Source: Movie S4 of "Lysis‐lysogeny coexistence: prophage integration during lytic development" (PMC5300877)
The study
The authors label single phage DNAs and the E. coli attB site, where lambda DNA can integrate, in live cells. They follow both by time-lapse microscopy alongside the fate of the infected cell.

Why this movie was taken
It is from the control infection with λint−, a phage whose mutated integrase makes it defective in integration. The host (LZ731) is dam−, so its own DNA is unmethylated. Yellow: SeqA-YFP bound to the methylated phage DNA; only the first two copies made from each infecting DNA stay labelled. Red: TetR-mCherry on about 200 tetO repeats about 1.5 kb from attB. Overlay of phase contrast (grey), mCherry, YFP and CFP; cyan reports a capsid protein in the tagged wild-type phage, and the paper does not clearly say that λint− carries that tag. Single panel, parts of neighbouring cells at the edge. Agarose pad, 30°C, images nominally every 5 min; printed clock 0 to 153 min. Scale bar 1 µm.

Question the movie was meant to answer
Without working integrase, how do the phage DNA and attB spots move relative to each other, and what happens to the cell?

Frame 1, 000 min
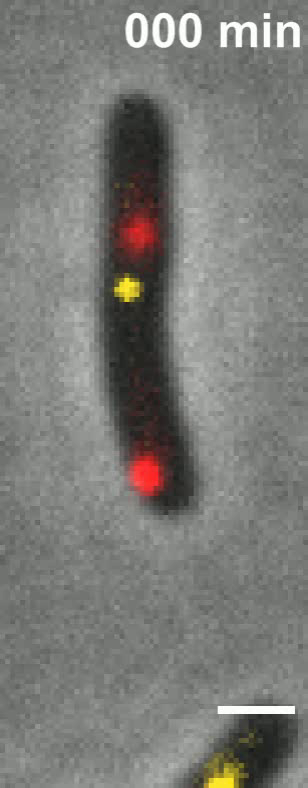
This E. coli cell has taken up lambda DNA and faces the phage's usual choice: replicate, build virions and lyse the host, or go lysogenic. From other work, lysogeny requires CII-driven expression of the repressor CI and of integrase, which, with host IHF, recombines phage attP with bacterial attB. Here the integrase is defective, so the movie asks how the phage DNA and attB move when they cannot be stably joined, and which fate the cell takes. SeqA-YFP marks the methylated strands that arrived with the phage. Because the dam− host cannot methylate new strands, one infecting DNA can give at most two labelled copies, and later copies go unseen. TetR-mCherry marks the chromosome beside attB.

At the start the cell is an intact rod, about 5.5 µm long and without a clear constriction. It carries two attB foci roughly 3 µm apart, so that locus has been replicated and its copies segregated, probably ahead of division. A single SeqA-YFP focus lies about 0.7 µm from the nearer attB, toward midcell. This fits one phage DNA that has entered, though unresolved sister copies are possible. No capsid signal is evident, and nothing yet indicates lysis or lysogeny.

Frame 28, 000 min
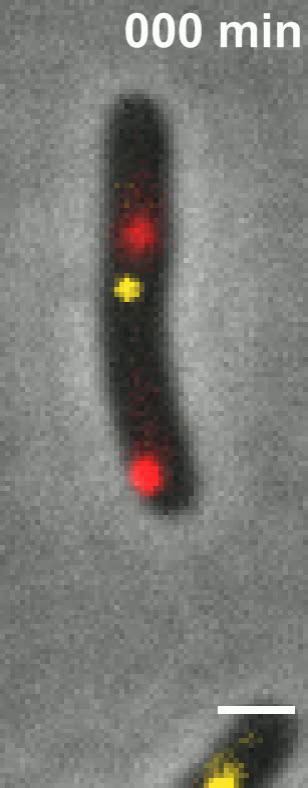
No biological time has passed: the clock still reads 0 min, and the cell, its two attB foci and the single SeqA-YFP focus are all exactly where they were. This is the same time point held on screen, so the stillness of the phage DNA says nothing about whether it is tethered, confined or free to move, nor whether it has begun to replicate. The starting arrangement therefore stands as the baseline, with one labelled phage DNA focus between the two attB copies and closer to one of them. That proximity at a single moment cannot be read as targeting of attB. The next time point will be the first test of whether the phage DNA stays in place, splits into two labelled copies or changes its distance from attB.

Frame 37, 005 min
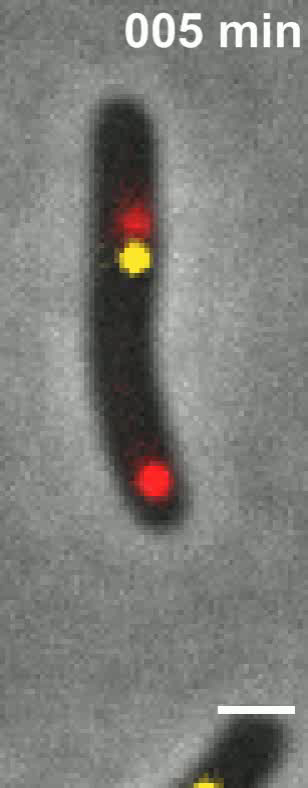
The phage DNA is mobile: within 5 min its SeqA-YFP focus has shifted about 0.4 µm toward the nearer pole and crossed to the other side of the cell's long axis. The neighbouring attB moved the same way but less, so their separation has narrowed from about 0.7 to 0.5 µm. Because this phage lacks working integrase, approach alone cannot signify integration. Confined diffusion in the crowded cell interior is probably enough to explain it, and one step cannot show direction or capture. No nucleoid stain is present, so the movie does not show whether the phage DNA lies within the chromosome or beside it.

The phage focus is also larger and brighter but still single. Replication may have produced two hemimethylated sisters that remain together, since SeqA is known to favour hemimethylated DNA, or more SeqA-YFP may have bound; a focal shift could mimic either. The host remains intact and slightly longer, with its attB copies about 0.2 µm farther apart, consistent with continued growth and chromosome segregation. Its fate is still open.

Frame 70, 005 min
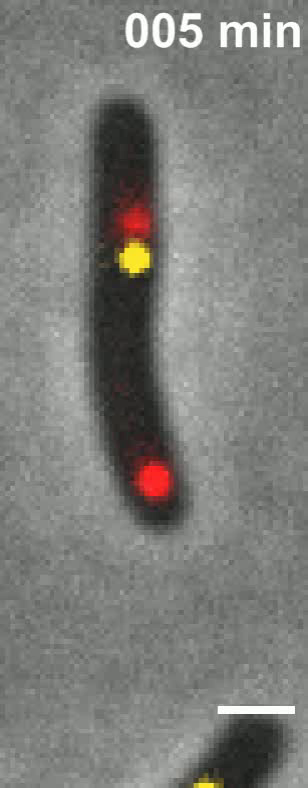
No biological time has passed: the clock still reads 5 min, and the SeqA-YFP focus, both attB foci and the cell outline are unchanged, so this is the same exposure held on screen. The phage DNA's place about 0.5 µm from the nearer attB is therefore still a single observation. It does not show that the phage DNA has paused there or been captured by the chromosome.

The two loci remain distinguishable as neighbouring foci. Even full overlap would not demonstrate joining, because molecules within a few hundred nanometres of each other merge optically. Without working integrase, the informative test is whether the phage DNA drifts away again or stays beside attB across several real time points. Whether the brighter focus holds one DNA or two unresolved sisters, and whether the cell will lyse or survive, both remain open.

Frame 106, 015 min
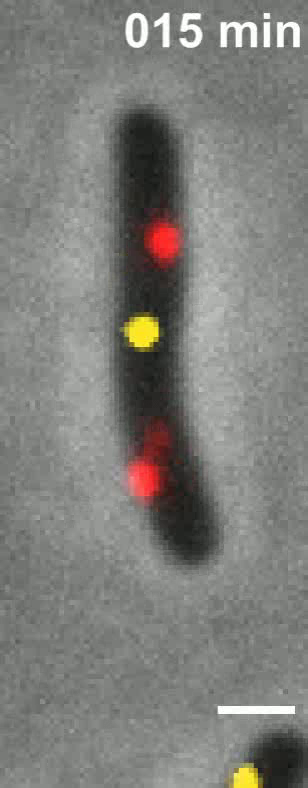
The phage DNA has left attB, so its early proximity was transient. It stayed within about 0.4–0.5 µm of the nearer attB through 10 min, then by 15 min lay about 1.2 µm away, close to midcell. Most of this separation came from the SeqA-YFP focus, since that attB held nearly the same distance from its pole. Without working integrase, a chance encounter without stable joining is the simplest reading, although the 5-min sampling cannot reveal the path or exclude brief contacts. The phage focus remains single, so any replicated sisters have not visibly separated.

The distal attB now lies about 0.6 µm farther from its elongating pole. It trailed a weak TetR-mCherry tail toward midcell at 10 min, which by 15 min is a weaker focus about 0.5 µm away. Two successive time points make a newly separated sister locus plausible, though an out-of-focus locus or movement during exposure could also explain it. The host has lengthened to about 6 µm without constricting or lysing, so it is still growing and its fate remains open.

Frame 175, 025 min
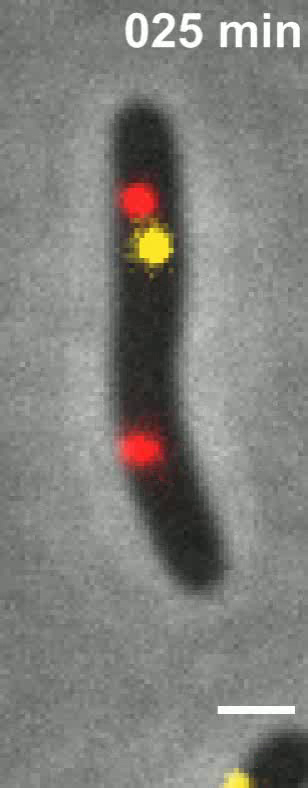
The phage DNA has returned to the attB it left and then separated from it slightly, which strengthens the case for repeated chance encounters rather than stable joining. Between 15 and 20 min its SeqA-YFP focus moved about 0.8 µm from midcell, partly overlapping that attB focus (centres about 0.4 µm apart). By 25 min both had shifted toward the nearer pole, attB by more, leaving about 0.6 µm between them. Such shared movement could reflect confinement in the same part of the cell and does not require a link. The phage focus is now broader but still single, so replicated sisters remain possible but unresolved.

The weak TetR-mCherry focus beside the distal attB is gone by 20 min, weakening the earlier suggestion of a newly separated sister locus, though sisters could have merged optically. The host has grown to about 6.4 µm, with no lysis, clear constriction or capsid signal, so its fate is still open.

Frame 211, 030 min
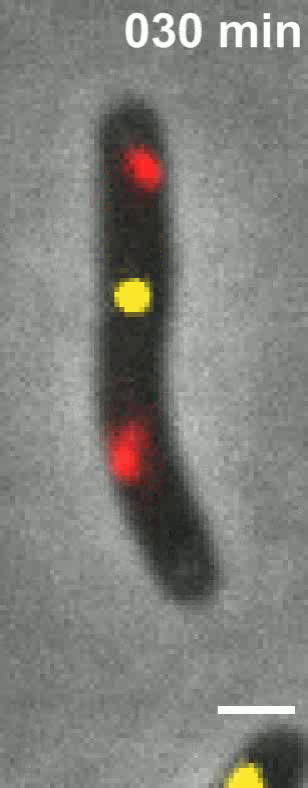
The phage DNA and its neighbouring attB have moved apart again, this time in opposite directions, which argues against a stable link between them. The SeqA-YFP focus moved about 0.6 µm toward midcell while that attB moved about 0.4 µm toward its pole and crossed the cell's long axis, widening the gap from about 0.6 to 1.7 µm. Their shared shift before 25 min therefore did not mark lasting co-movement. An untethered phage DNA wandering through the cell remains the simplest explanation, and it now lies between the two attB copies, about 2 µm from the distal one. In other infections with nucleoid staining, early lambda DNA favoured nucleoid-free zones and avoided attB [PMC7393140], so it may be moving beside the chromosome rather than through it.

The SeqA-YFP focus is compact again, so its earlier breadth is weak evidence for sister DNAs; blur or movement could explain it. Both TetR-mCherry foci are now elongated, perhaps from locus motion or barely separated sister loci. The attB copies are about 0.5 µm farther apart and the host is slightly longer, consistent with continued growth and chromosome segregation, with no sign of lysis.

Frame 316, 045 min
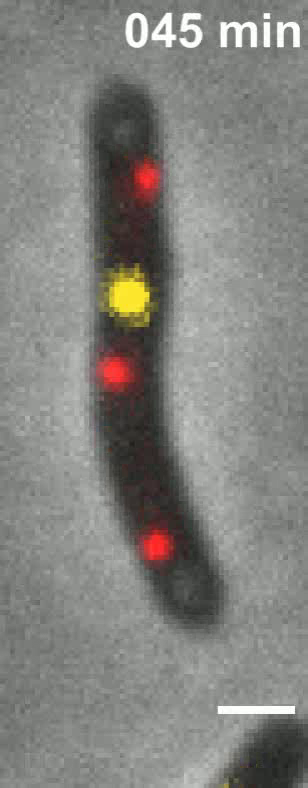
The host is still replicating and segregating its chromosome: the distal attB has split into two sister loci. They were about 0.6 µm apart at 35 min, 1.2 µm at 40 min and 2.3 µm at 45 min, one moving to midcell and the other toward its pole. This steady, opposed movement fits bulk chromosome segregation better than random jitter and supports reading that focus's elongation at 30 min as barely separated sisters. The other attB has become compact again and still shows one focus, so its sisters are either unresolved or not yet made.

The phage DNA keeps wandering independently. It came within about 1.2 µm of its original attB neighbour at 35–40 min, then moved back to about 1.5 µm. Its closest attB is now the inner sister, roughly 1 µm away, largely because segregation carried that locus toward it. Its SeqA-YFP focus is broader but single, so replication remains unproven.

Both cell ends now hold a rounded, phase-pale zone that no attB focus enters, perhaps chromosome-free polar cytoplasm, though phase contrast cannot name its contents. The host, now over 7 µm long, shows no lysis or clear constriction.

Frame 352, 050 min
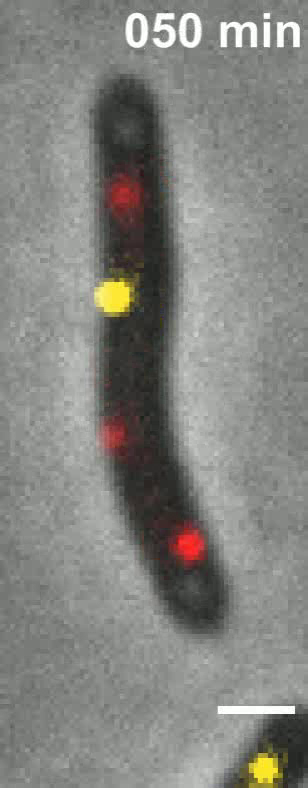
The attB loci are mobile within their chromosome territories, so the phage DNA's distance from them changes even when it barely moves itself. The inner sister attB moved about 0.8 µm back toward its distal partner, cutting their separation from about 2.3 to 1.7 µm. This qualifies the earlier reading of steady segregation: the sisters remain resolved, but their separation includes substantial back-and-forth movement.

The SeqA-YFP focus kept almost the same lengthwise position and shifted about 0.2 µm toward the side of the cell. The inner sister's retreat therefore accounts for most of their gap growing from about 1.0 to 1.8 µm, and the original attB, about 1.4 µm away, is again the nearest. Neither locus holds the phage DNA, as expected without stable joining. The phage focus is compact again, so its breadth at 45 min is not good evidence for replicated sisters.

Two attB foci are dimmer, probably because they moved out of focus, since the third stays bright. The host remains intact and unconstricted, with its fate undecided.

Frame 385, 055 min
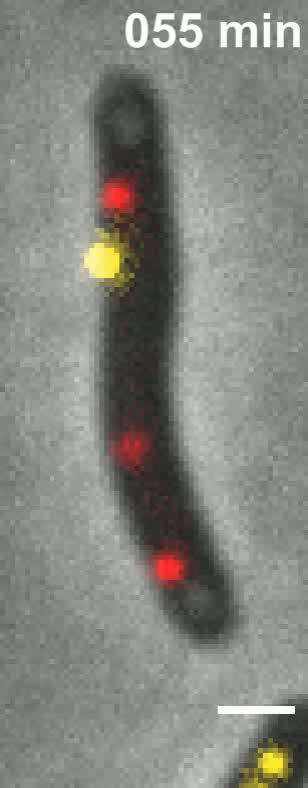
The phage DNA has moved back toward its original attB neighbour, and this time most of the approach is its own. Its SeqA-YFP focus shifted about 0.5 µm toward that pole while the attB barely moved, narrowing their gap from about 1.4 to 0.9 µm. The foci remain clearly separate, so this looks like another excursion by an untethered molecule. The phage focus now lies at the cell's side, perhaps at the nucleoid edge, although slight misalignment between channels could exaggerate this. A faint halo surrounds its compact core, but no second focus has separated, so replication remains unproven.

The sister attB loci stay resolved about 1.7 µm apart. The distal sister crossed the cell's long axis, showing local mobility without further net segregation. The original attB is bright again, supporting the idea that its dimming at 50 min was a focus effect. The host has lengthened slightly to roughly 7.6 µm without a clear constriction, lysis or evident capsid signal, so its fate remains open.

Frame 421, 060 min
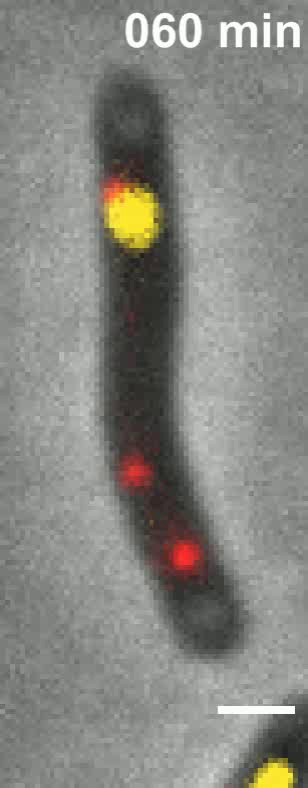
The phage DNA has come back to its original attB, its third close approach to this locus. The SeqA-YFP focus moved about 0.7 µm poleward and from the cell's side onto its long axis, while the attB shifted only about 0.1 µm. Their gap fell from about 0.9 to roughly 0.4 µm, an approximate value because the enlarged phage signal partly covers the attB focus. Without working integrase, overlap at this resolution is still best read as another chance encounter; whether they separate again is the test.

The phage focus is much broader, about 0.85 µm along the cell, as unresolved sister DNAs would make it. The TetR-mCherry foci in the same cell did not broaden, which argues against a general loss of focus, but a change in the SeqA-YFP channel alone remains possible: a neighbouring cell's focus, partly outside the view, also looks larger.

The distal attB sisters drew closer, from about 1.7 to 1.25 µm. The inner one has now moved away from midcell at three successive time points, so this looks like persistent retreat rather than back-and-forth motion. The host is slightly longer, intact and unconstricted, with its fate open.

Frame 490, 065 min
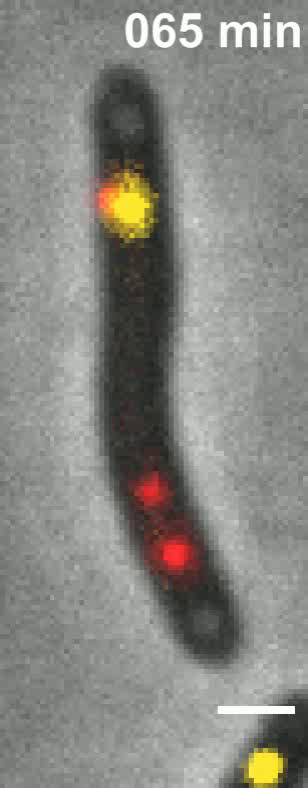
The phage DNA has lingered beside its original attB for a second consecutive time point. The attB shifted about 0.2 µm back from its pole while the SeqA-YFP focus kept almost the same distance from that pole, leaving them roughly side by side across the cell, about 0.3 µm apart. Persistence over 5 min does not show capture: the two were similarly close at 5–10 min and then parted. Without working integrase, confinement in the same part of the cell could account for it.

The phage signal keeps a bright core with a broad, diffuse rim, still about 0.9 µm along the cell. Its core has shrunk since 60 min while the neighbouring cell's has not, so a shared focus change does not readily explain the breadth; two unresolved labelled copies remain possible but unproven.

The distal attB sisters drew closer again, from about 1.25 to 0.9 µm, because the inner sister retreated about 0.4 µm from midcell, its fourth step in the same direction. That reverses its earlier segregation and is too consistent for local jitter. The host, near 8 µm along its curve, remains unlysed and without clear constriction.

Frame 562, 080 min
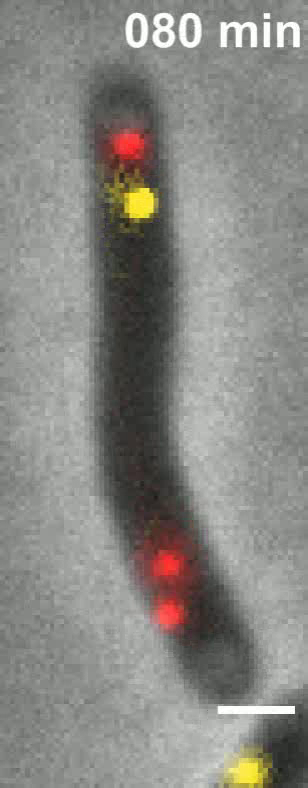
The close association between phage DNA and its original attB, the longest so far at about 15 min, has ended without the two moving as a unit. They stayed within roughly 0.5 µm through 75 min, but attB crossed the cell's long axis during that time while the SeqA-YFP focus barely moved. By 80 min attB had shifted about 0.4 µm toward its pole, opening the gap to nearly 0.8 µm. This separation answers the test set at 60 min: proximity, even when prolonged, was not stable joining. A dim SeqA-YFP cloud lies to one side of the compact core at 75–80 min; a second, out-of-focus labelled copy is possible but unproven.

The chromosome is withdrawing from the cell middle. The inner sister attB has moved steadily poleward since 45 min, by about 2.7 µm while the whole cell lengthened only 1.2 µm, and now lies about 0.65 µm from its partner. It is about 5.5 µm from the original attB, compared with 3.8 µm at 65 min, so growth alone cannot explain the widening gap. In other lytic infections with all phage DNA labelled, its expansion pushed attB toward the poles [PMC7393140]; that probably happens here, although later phage copies are unlabelled. The host, now about 8.5 µm long, lacks clear constriction or lysis.

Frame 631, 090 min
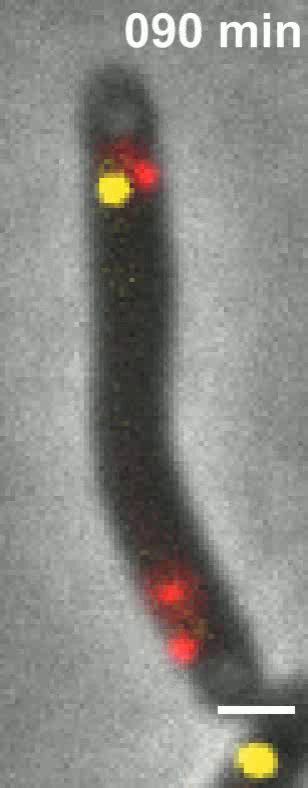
The phage DNA and its original attB have come close again, this time mainly because attB moved. The gap narrowed from nearly 0.8 µm to about 0.5 µm by 85 min and then to near 0.4 µm. The attB moved roughly 0.4 µm back from its pole, while the SeqA-YFP focus crossed the cell's long axis with little lengthwise movement. By 90 min the two lie on opposite sides of the cell, so they share a region but keep rearranging within it. This fits repeated encounters between separate molecules in a confined space better than a fixed link.

TetR-mCherry haze around this attB at 85 min has become a faint patch about 0.4 µm poleward of it by 90 min. It may be a newly replicated sister locus lying out of focus, but unbound reporter is possible. The distal sisters lie 0.5–0.7 µm apart, both still shifting toward their pole, so the attB-free middle of the cell remains about 5.5 µm long. The host is slightly longer, still unlysed and without clear constriction.

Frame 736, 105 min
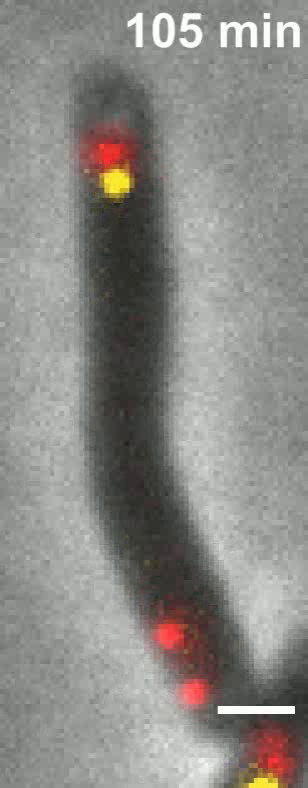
The phage DNA has now stayed near its original attB for about 20 min (85–105 min), the longest association yet, but the two still rearrange around each other. Their separation stays near 0.4–0.5 µm while attB moves about 0.3 µm poleward and, between 100 and 105 min, crosses the cell to lie almost directly poleward of the SeqA-YFP focus. This suggests shared confinement near the pole, although this movie cannot exclude weak, transient attachment.

The faint TetR-mCherry patch, lying across the cell from attB at 95 min, fades to weak haze at 100 min, and the attB signal is broad at 105 min. A sister locus moving through focus could produce this but remains unproven. The distal sisters spread to about 1.0 µm, then drew back to 0.8 µm; both shifted toward their pole, leaving the inner one over 6 µm from the original attB. Chromosomal attB thus occupies only the two ends, with the phage DNA at the edge of the empty middle.

The host, now nearly 9 µm long, still lacks a clear constriction. Phage Kil, shown elsewhere to block FtsZ ring assembly during lytic growth [PMC3961180], might contribute, but slow division is equally possible. No lysis is visible.

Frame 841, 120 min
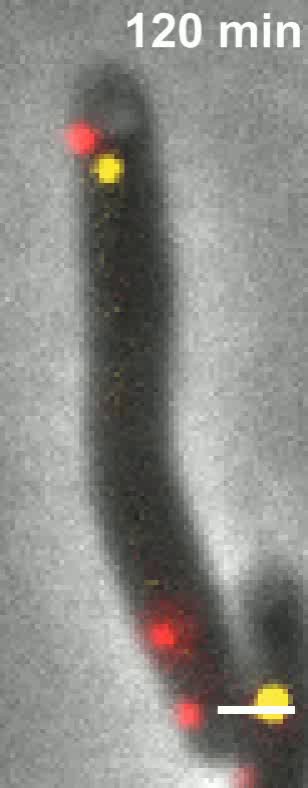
The phage DNA remains confined with its original attB, extending their association to about 35 min (85–120 min), but the two never settle into one position. Their separation stays around 0.45–0.5 µm as both edge poleward, then by 120 min attB slips about 0.3 µm sideways to the cell's flank. Distance alone cannot separate this from joining: in the study's wild-type movie showing integration in a lytic cell, the two spots also lay about 0.2–0.5 µm apart. The argument against joining here is the defective integrase, so lingering nearby is not, by itself, evidence of integration. The TetR-mCherry haze around attB lasts to 115 min and is nearly gone at 120 min, when the focus is compact, leaving an out-of-focus sister unproven.

The distal sisters separated from about 0.8 to 1.1 µm, mainly because the outer one moved with the elongating pole. All attB foci stay near the two ends, about 6.5 µm apart across an empty middle. The host, now over 9 µm long and widened from about 0.9 to 1.05 µm since the start, remains unlysed and without clear constriction; the phage focus is still single.

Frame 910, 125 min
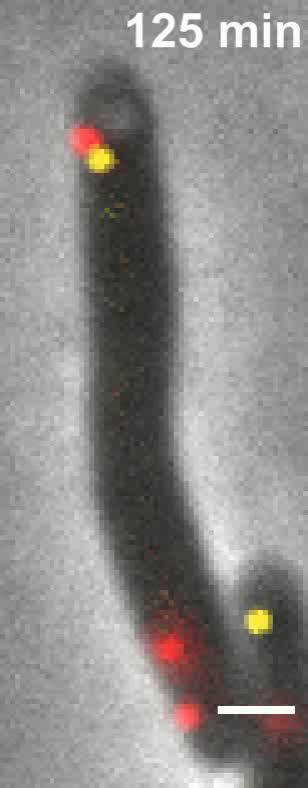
The phage DNA has moved closer to its original attB, extending their association to about 40 min (85–125 min). The SeqA-YFP focus shifted about 0.15 µm toward the pole while attB hardly moved, narrowing the gap from about 0.5 to 0.35 µm. The signals now touch but their centres remain distinct, so this is within the range of earlier encounters that ended in separation. A neighbouring cell's SeqA-YFP focus appears about 1 µm from its previous place. If it is the same DNA, labelled phage DNA can move that far in 5 min, but one jump does not show that this focus is unusually restricted.

The distal sisters closed from about 1.1 to 0.9 µm as the inner one moved poleward, so attB stays confined to the cell ends. Diffuse TetR-mCherry around it could be an out-of-focus sister locus or unbound reporter. The pale polar zone beside the phage DNA is unchanged from recent time points; the attB and phage foci sit at its inner edge rather than inside it, so it may limit how far DNA can move poleward. The cell outline remains intact, with no lysis or clear constriction.

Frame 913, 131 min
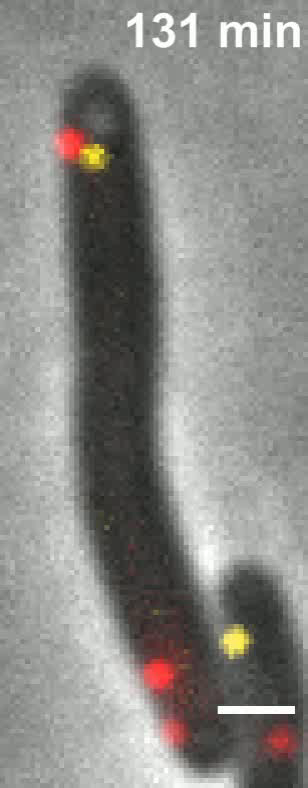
The phage DNA and its original attB stay close but keep rearranging, extending their association to about 46 min (85–131 min) without visible merging. Relative to the cell, the SeqA-YFP focus moved about 0.1 µm toward the pole and inward from the flank, while attB stayed against the side. The gap is still about 0.35 µm, but the two now lie more side by side, which fits separate molecules sharing a confined polar space, though transient attachment remains possible. The neighbouring cell's SeqA-YFP focus moved only about 0.15 µm within its cell this time, so labelled phage DNA elsewhere can also stay local.

The distal sisters closed from about 0.9 to 0.75 µm, mainly because the inner one moved poleward, leaving nearly 7 µm between it and the original attB. TetR-mCherry haze near them is weaker and spread more widely, favouring unbound reporter over an out-of-focus locus. The phage-bearing pole has a darker rim, but its pale centre is as pale as before, so that zone persists. The host remains unlysed and without clear constriction.

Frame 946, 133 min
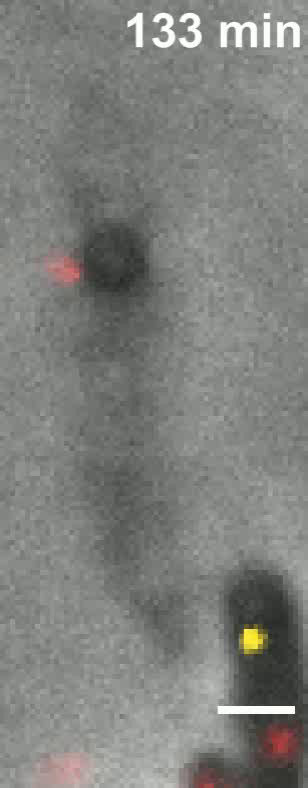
The host has lysed, so this infection ends on the lytic path despite about 46 min of phage DNA and attB lingering together. Within 2 min the dense rod lost most of its contents, leaving a faint ghost and one dark rounded body, about 0.8–0.9 µm across, probably a remnant still holding condensed cytoplasm. The intact neighbour keeps its SeqA-YFP focus, so this is not a focus artefact. Such abruptness fits lambda's known program: holin opens the inner membrane, endolysin cuts the peptidoglycan and spanins disrupt the outer membrane.

The host's SeqA-YFP focus is gone, and faint, smeared TetR-mCherry patches lie beside the remnant and outside the former outline near the opposite pole, probably spilled chromosome or bound debris. Their positions no longer report attB dynamics in a living cell.

Lysis also makes phage replication likely, although the labelled focus never divided; with a similar SeqA reporter, 11 of 91 lytic cells kept a non-separating focus [PMC5303824]. No capsid signal appeared before or at lysis. In two of the study's wild-type lytic movies that reporter brightened about 50 min or more beforehand, so this phage probably lacks the tag, and its absence says nothing about virion assembly.

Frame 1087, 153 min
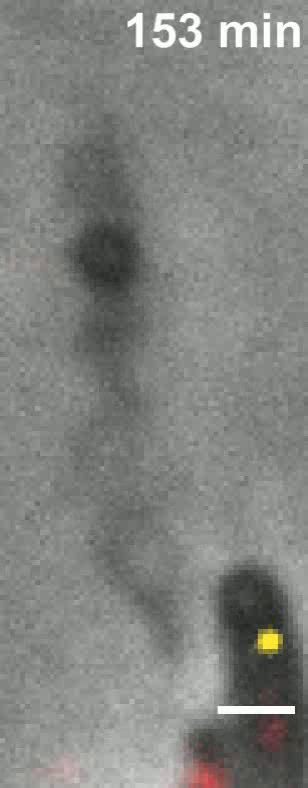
The lysed host does not recover: over 20 min its envelope remains collapsed and no SeqA-YFP focus reappears. By 138 min the ghost has drawn into denser material on either side of the rounded body, leaving a thin, bent strand at the other end. This is probably envelope debris resettling, with little change afterward. The rounded body persists, so whatever it encloses was not released in the initial burst.

The TetR-mCherry patch beside it stretches outward into a streak about 1 µm long by 138 min, then nearly disappears by 153 min. This fits spilled chromosomal DNA spreading, with reporter loss or bleaching.

The intact neighbour's SeqA-YFP focus keeps moving, about 0.2 µm per step, yet stays within about 0.4 µm, showing that labelled phage DNA can also remain locally confined elsewhere. For the followed cell, the answer is repeated approach and separation, prolonged proximity without demonstrated joining, then lysis. One cell cannot show that the integrase defect caused that fate.

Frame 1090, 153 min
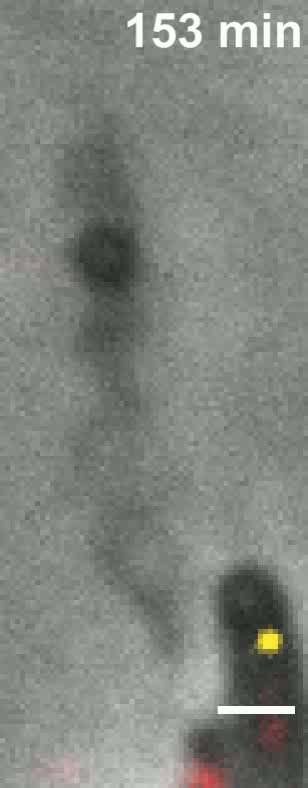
No biological time has passed: the clock still reads 153 min, and the lysed host's ghost, its rounded remnant and the intact neighbour's SeqA-YFP focus are unchanged, so this is the final time point held on screen. The neighbour's still focus therefore says nothing about whether its phage DNA has become tethered, and the ghost's stillness is not further evidence that the debris has settled.

The movie ends with the followed cell lysed and the neighbour's fate unresolved. That neighbour remains dense and keeps its labelled phage DNA, but the followed cell looked just as intact 2 min before it lysed, so an intact outline does not predict survival or lysogeny. Whether defective integrase makes lysis more likely would need many infected cells compared with wild-type phage.

